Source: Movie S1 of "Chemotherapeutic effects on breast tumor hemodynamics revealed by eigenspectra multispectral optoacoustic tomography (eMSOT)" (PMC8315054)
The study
The authors grow human KPL-4 breast tumors in the mammary fat pad of hairless NOD.SCID mice, treat the mice with saline or Taxotere (docetaxel), and image tumor blood and oxygenation without injected contrast.

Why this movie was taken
It tests vascular function with an oxygen challenge on the last imaging day (day 63 after implantation) in isoflurane-anaesthetised mice. Each panel is one central cross-section of one tumor: saline controls on the left (two panels visible, although the legend says three), five Taxotere-treated tumors on the right. Colour is blood oxygen saturation from 0% (green) to 100% (red), over a grey anatomical image; black pixels within the colour map had too little hemoglobin signal for a reliable fit. The label at top shows the breathing gas: 21% O2 (grey arrow) for about 4.5 min, then 100% O2 (green arrow). Frames are about 29 s apart; the printed clock runs 00:00 to 10:00 (min:s). Scale bars 2 mm in the matching figure.

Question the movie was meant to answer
Does blood oxygen saturation in each tumor change when the breathing gas is switched, where, and how do the two groups compare?

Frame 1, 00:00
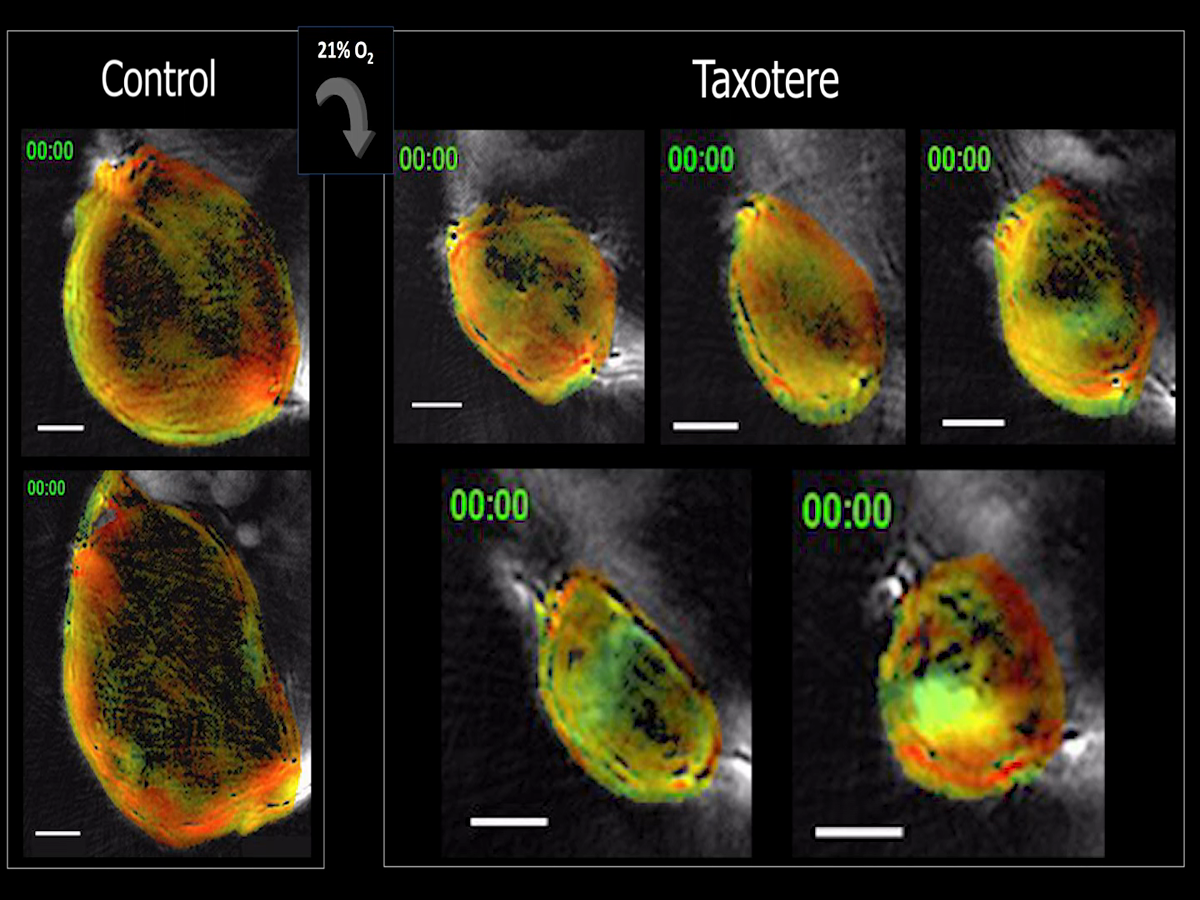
KPL-4 tumor cells draw on vessels recruited from the mouse's mammary fat pad. Red cells entering those vessels unload oxygen as they pass consuming cells, so saturation reflects the balance between inflow and consumption. The map reads hemoglobin in blood, not oxygen in tissue. Breathing pure oxygen should raise arterial oxygen, leaving more on hemoglobin after extraction, but only where vessels still connect to flowing blood. The gas switch therefore tests perfusion, and docetaxel, which stabilises microtubules and can injure endothelium as well as tumor cells, may have altered it.

On air, every tumor is heterogeneous. By the scale bars, the controls are roughly 14–17 mm long and the treated tumors about 6–9 mm, consistent with drug-restrained growth. Each section appears to bulge from the host body, so one flank faces body tissue and the outer rim and base (here, the end opposite the upper pole) face the skin. Both controls keep well-oxygenated blood in parts of the rim, while their interiors are riddled with pixels lacking enough hemoglobin signal. These cores are probably poorly vascularised, compressed or necrotic, though light lost with depth could contribute. Treated tumors have smaller gaps and more measurable interior blood, but some is desaturated: the third has a low patch beside its core, the fourth a poorly saturated core, the fifth a strong-signal, low-saturation pocket, perhaps pooled or slow-moving blood. No response can be judged yet.

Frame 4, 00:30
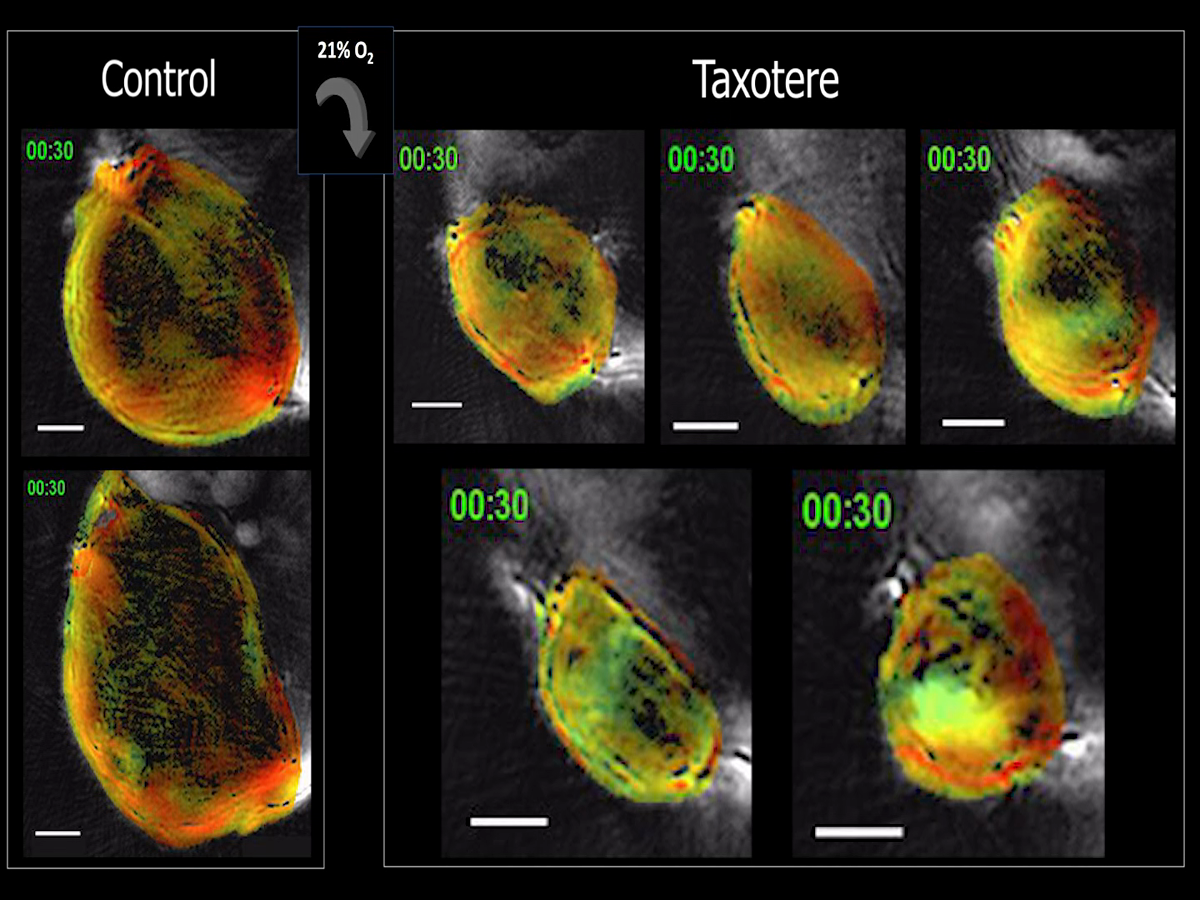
Still on air, the tumors hold a near-steady balance between oxygen delivered by inflowing blood and oxygen extracted by the tissue. Each keeps its own pattern over this half minute: the controls retain well-oxygenated rim segments around cores with little measurable hemoglobin, and the desaturated core and pocket in the two lower treated tumors stay in place. That persistence suggests lasting differences in local supply and consumption rather than momentary fit errors, although a consistent depth-related bias would persist too.

Small patches do drift. Part of the smaller control's upper margin reads slightly less saturated, as do much of the first treated tumor and the upper margin of the fifth, while the second is unchanged and part of the fourth's body-facing margin rises. With the gas unchanged and only two time points, these shifts could be measurement scatter, breathing motion or spontaneous changes in flow through unstable tumor vessels, which are known from other tumors. They give a first sense of the baseline variation that any response to pure oxygen must exceed.

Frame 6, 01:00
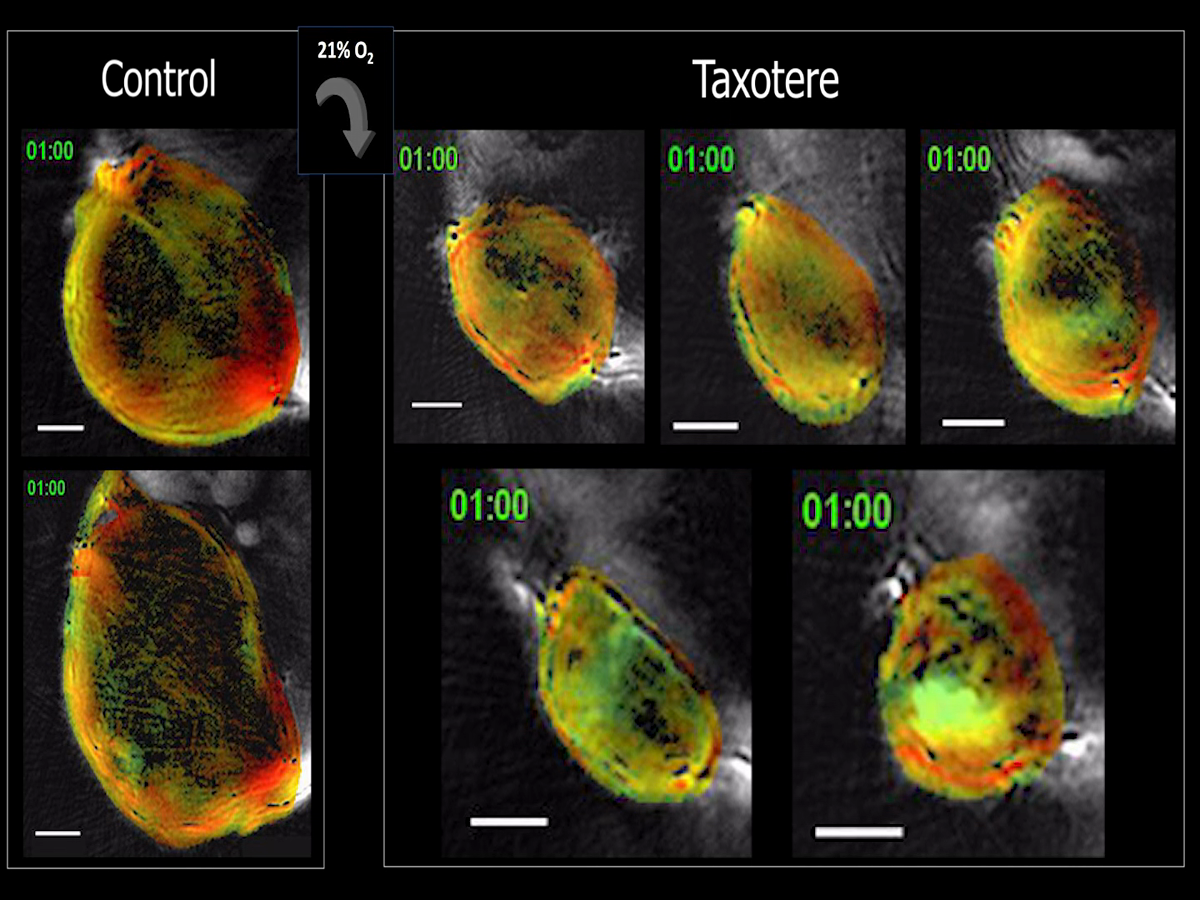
Breathing air, the tumors still show no shared trend; blood oxygenation drifts locally and in opposite directions. In both controls, the already well-oxygenated body-facing flank reads more saturated, while in the larger control the opposite outer rim and part of the base read less saturated. Among treated tumors, the first regains what it had lost, whereas the second slips slightly, the fourth loses saturation along its upper, body-facing margin and the fifth along its body-facing flank, even as the fifth's top recovers. The fourth's core and the fifth's pocket stay desaturated.

A change in arterial oxygen should push all perfused regions of one tumor the same way, so opposing shifts within one tumor argue against a systemic cause. Blood may be redistributing between vessel territories as local resistance changes. Equally, eMSOT fits how light spectra change with depth on a coarse grid and interpolates smoothly between grid points (PMC4931322), so a slightly different fit could shift whole regions together. The hemoglobin-poor cores barely change, which suggests a lasting lack of measurable blood rather than brief vessel closure. Baseline variation is therefore regional, and a convincing oxygen response must be larger and sustained.

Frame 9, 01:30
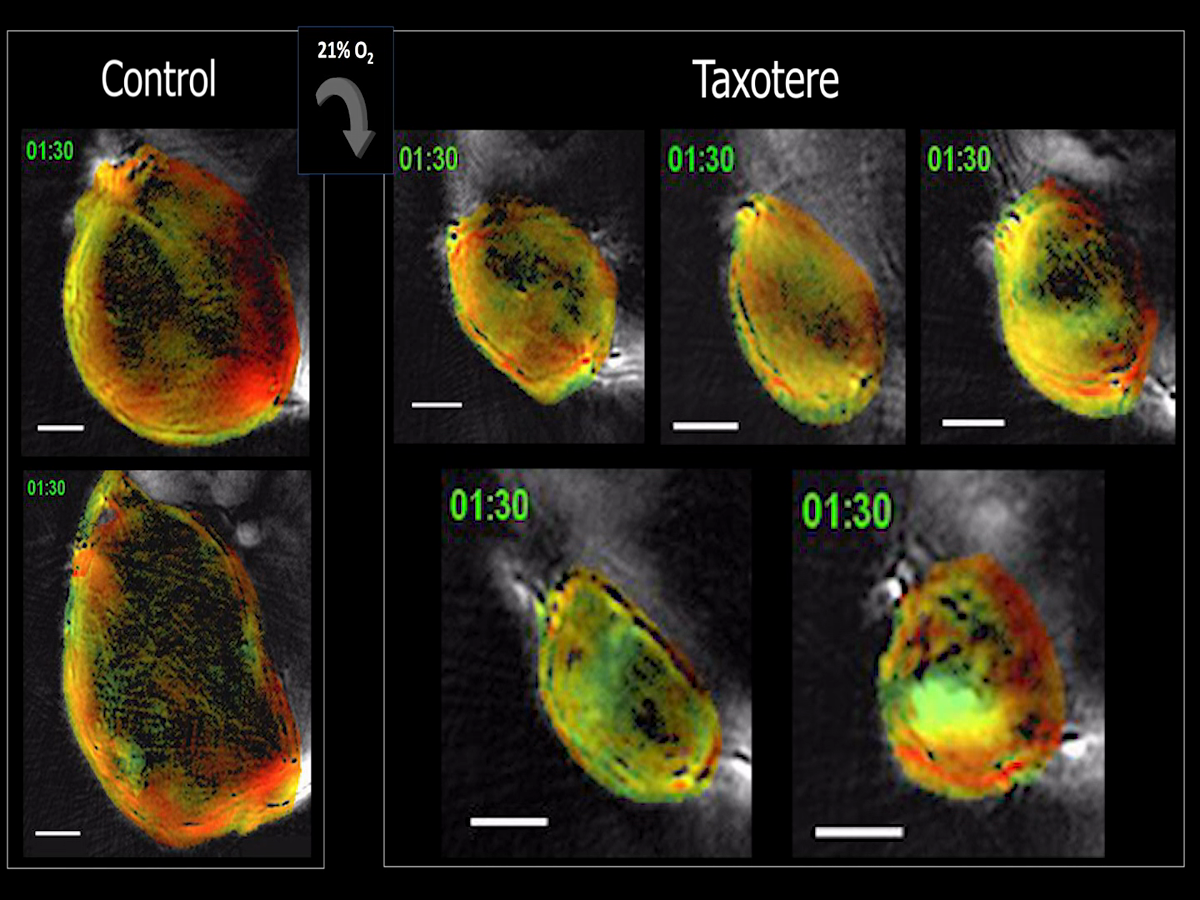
Tumor blood oxygenation keeps shifting by region while the mice still breathe air. In the smaller control, high saturation now reaches abruptly further up the flank that was already well oxygenated. In the larger control, the corresponding flank loses some of its earlier rise, while parts of the base read higher. Among treated tumors, the first gives back its small gain and the second rises slightly. The third reads less saturated on the outer side of its hemoglobin-poor core but more saturated along its body-facing margin. The fourth's upper margin and the fifth's flank regain what they had just lost, beside an unchanged core and pocket.

The reversals favour fluctuation around a baseline over a steady climb. The smaller control's flank is the exception, having risen over two intervals. Easing resistance in a feeding vessel could send more blood through that territory, so each red cell gives up less oxygen, but a regional shift in the spectral fit would look similar. Because this rise precedes the gas switch, further gain there would be weak evidence of an oxygen response.

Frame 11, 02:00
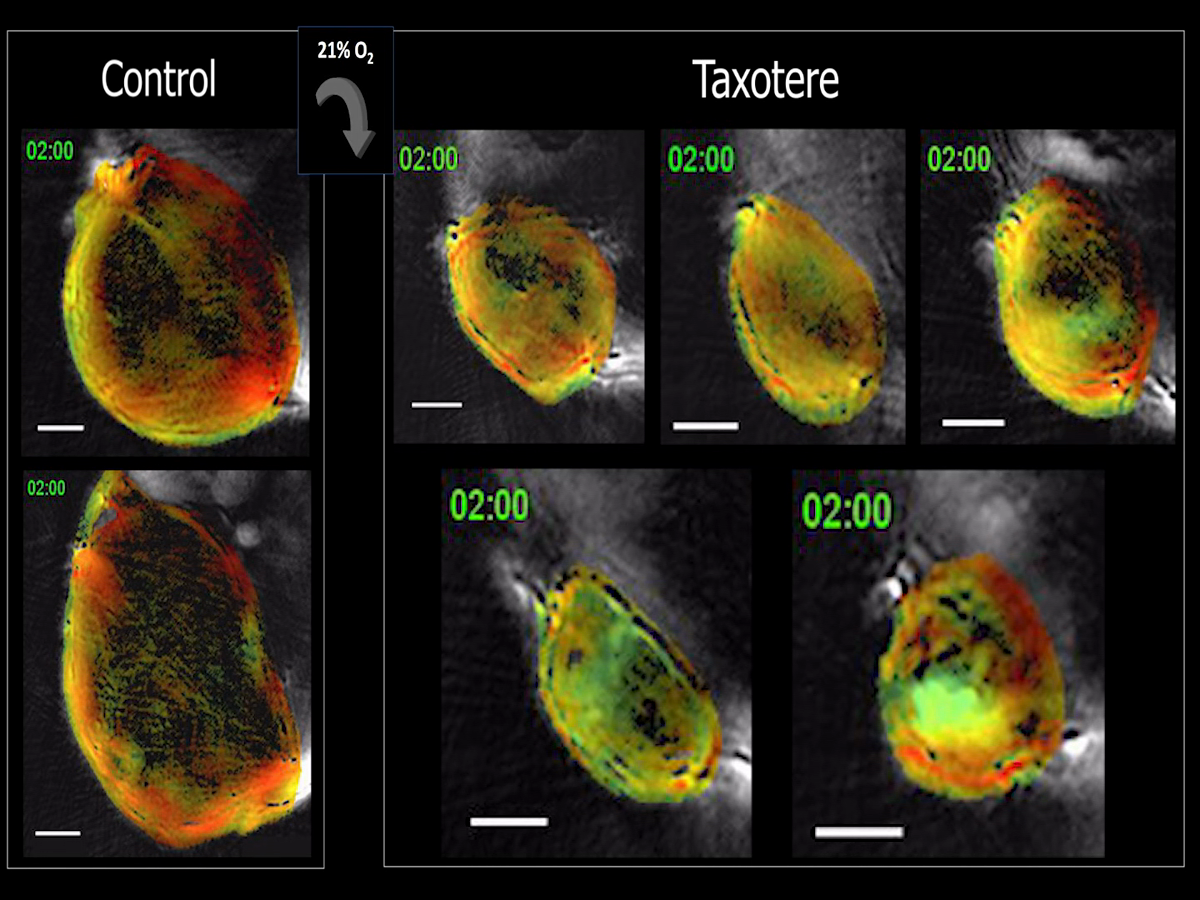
Still on air, blood oxygenation in the tumors keeps fluctuating without a shared direction. In the larger control, the upper part of the body-facing flank and the opposite outer rim gain saturation while the lower part of that flank slips. In the smaller control, high saturation shifts up the flank: the upper margin gains as the lower flank falls back. Among treated tumors, the first recovers along its body-facing margin and the third beside its hemoglobin-poor core, leaving desaturated blood mainly between that core and the base. The second reads slightly less saturated, the fourth falls along its upper, body-facing margin and around the top of its core, and the fifth falls along its flank beside an unchanged pocket.

Up-and-down swings within a minute are too fast for vessel growth or loss, and faster than the 2–5 cycles per hour that dominate rapid oxygen cycling in other tumors (PMC7793090). Changing vascular tone or pressure could alter red-cell transit and extraction this quickly, but so could scatter in the spectral fit; saturation alone cannot separate them. The fifth tumor's stable pocket fits blood exchanging slowly with the circulation, though only the gas switch can test that.

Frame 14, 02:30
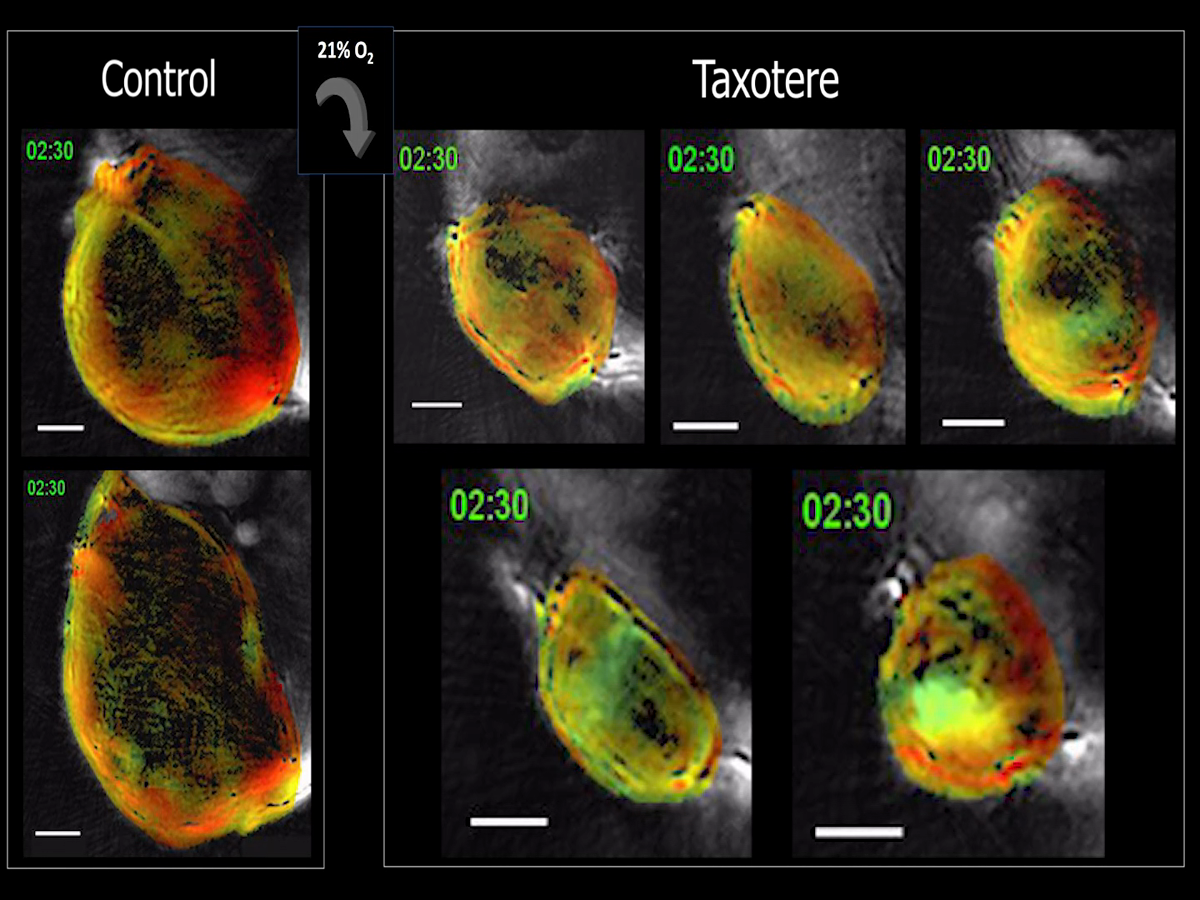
Blood oxygenation in the tumors is still shifting on air, and several treated tumors now edge upward together. The first gains saturation through its lower interior and along one side, the fourth along its upper and outer margins, and the fifth along its already well-oxygenated flank. The fourth's desaturated core and the fifth's pocket persist. These tumors are in different mice, probably scanned separately, so the shared direction may be chance or a common drift as anaesthesia and breathing settle. Either way, some rise precedes pure oxygen.

The controls instead show opposing shifts within one tumor: in both, the upper part of one rim loses saturation while the same side gains nearer the base. In the smaller control, this splits the flank that had seemed to act as one unit, so a single feeding vessel opening up now explains it less well. Blood redistributing between smaller branches would fit, as would a change in the depth-dependent spectral fit. Their hemoglobin-poor cores change little.

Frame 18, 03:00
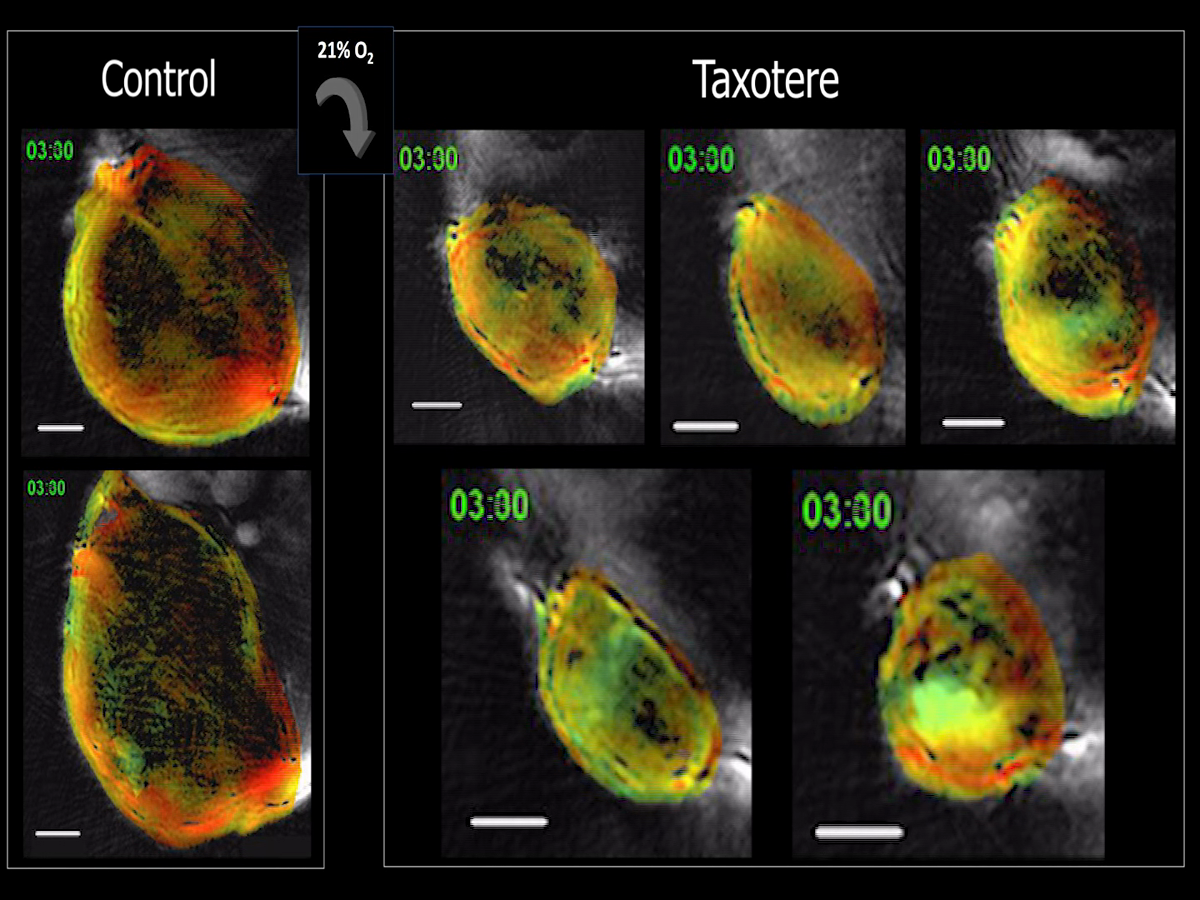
Most of the tumors now carry less oxygenated blood, although the mice still breathe air, but the loss falls in different places. At 03:00 the smaller control's lower flank and basal corner read lower while its upper margin stays well saturated; this frame interleaves 03:00 with 03:30, so it already shows that upper margin fading in turn. In the larger control, the upper body-facing rim and the measurable blood in the core read lower, while the lower part of the same flank and one basal corner gain. The first, fourth and fifth treated tumors give back their recent gains, so that upward drift was not the start of a sustained trend. The second roughly holds.

Less oxygen arriving, or slower flow with more extraction, would lower rim and core together, and isoflurane can depress breathing and blood pressure. However, the mice are separate, and opposing changes along one flank argue against a uniform arterial fall. Flow shifting between neighbouring branches or an alternating spectral fit explains those better. A later rise could still partly be recovery from this dip rather than a response to pure oxygen.

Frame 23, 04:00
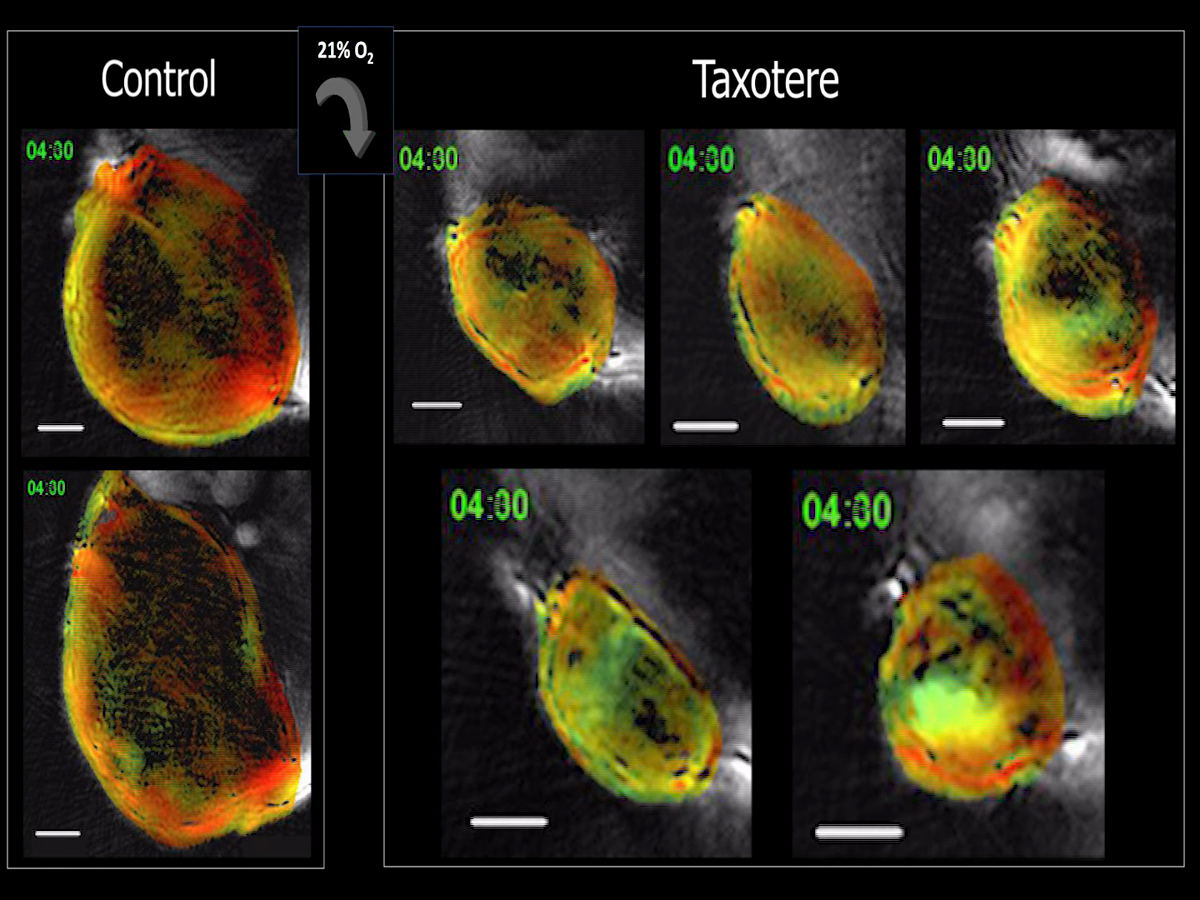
Tumor blood regains oxygen after the earlier dip, although the label still shows air. The fall first deepened along the smaller control's strong flank by 03:30. By 04:00 that flank had rebounded, with high saturation running from the base up to the upper margin. In the larger control, the upper rim that had been losing oxygen also became better saturated. Gains among treated tumors are smaller, clearest along one margin of the first and the well-oxygenated flank of the fifth. The fourth's core and the fifth's pocket stay desaturated.

A rebound within half a minute fits restored inflow or less extraction per red cell, perhaps as breathing or blood pressure recovers under isoflurane; a shift in the spectral fit remains possible. Similar timing in separate mice could also mean gas delivery and label are slightly misaligned, but nothing here shows that. Since control rims can swing this much on labelled air, an oxygen response must outlast such a rebound or reach regions that have so far stayed desaturated.

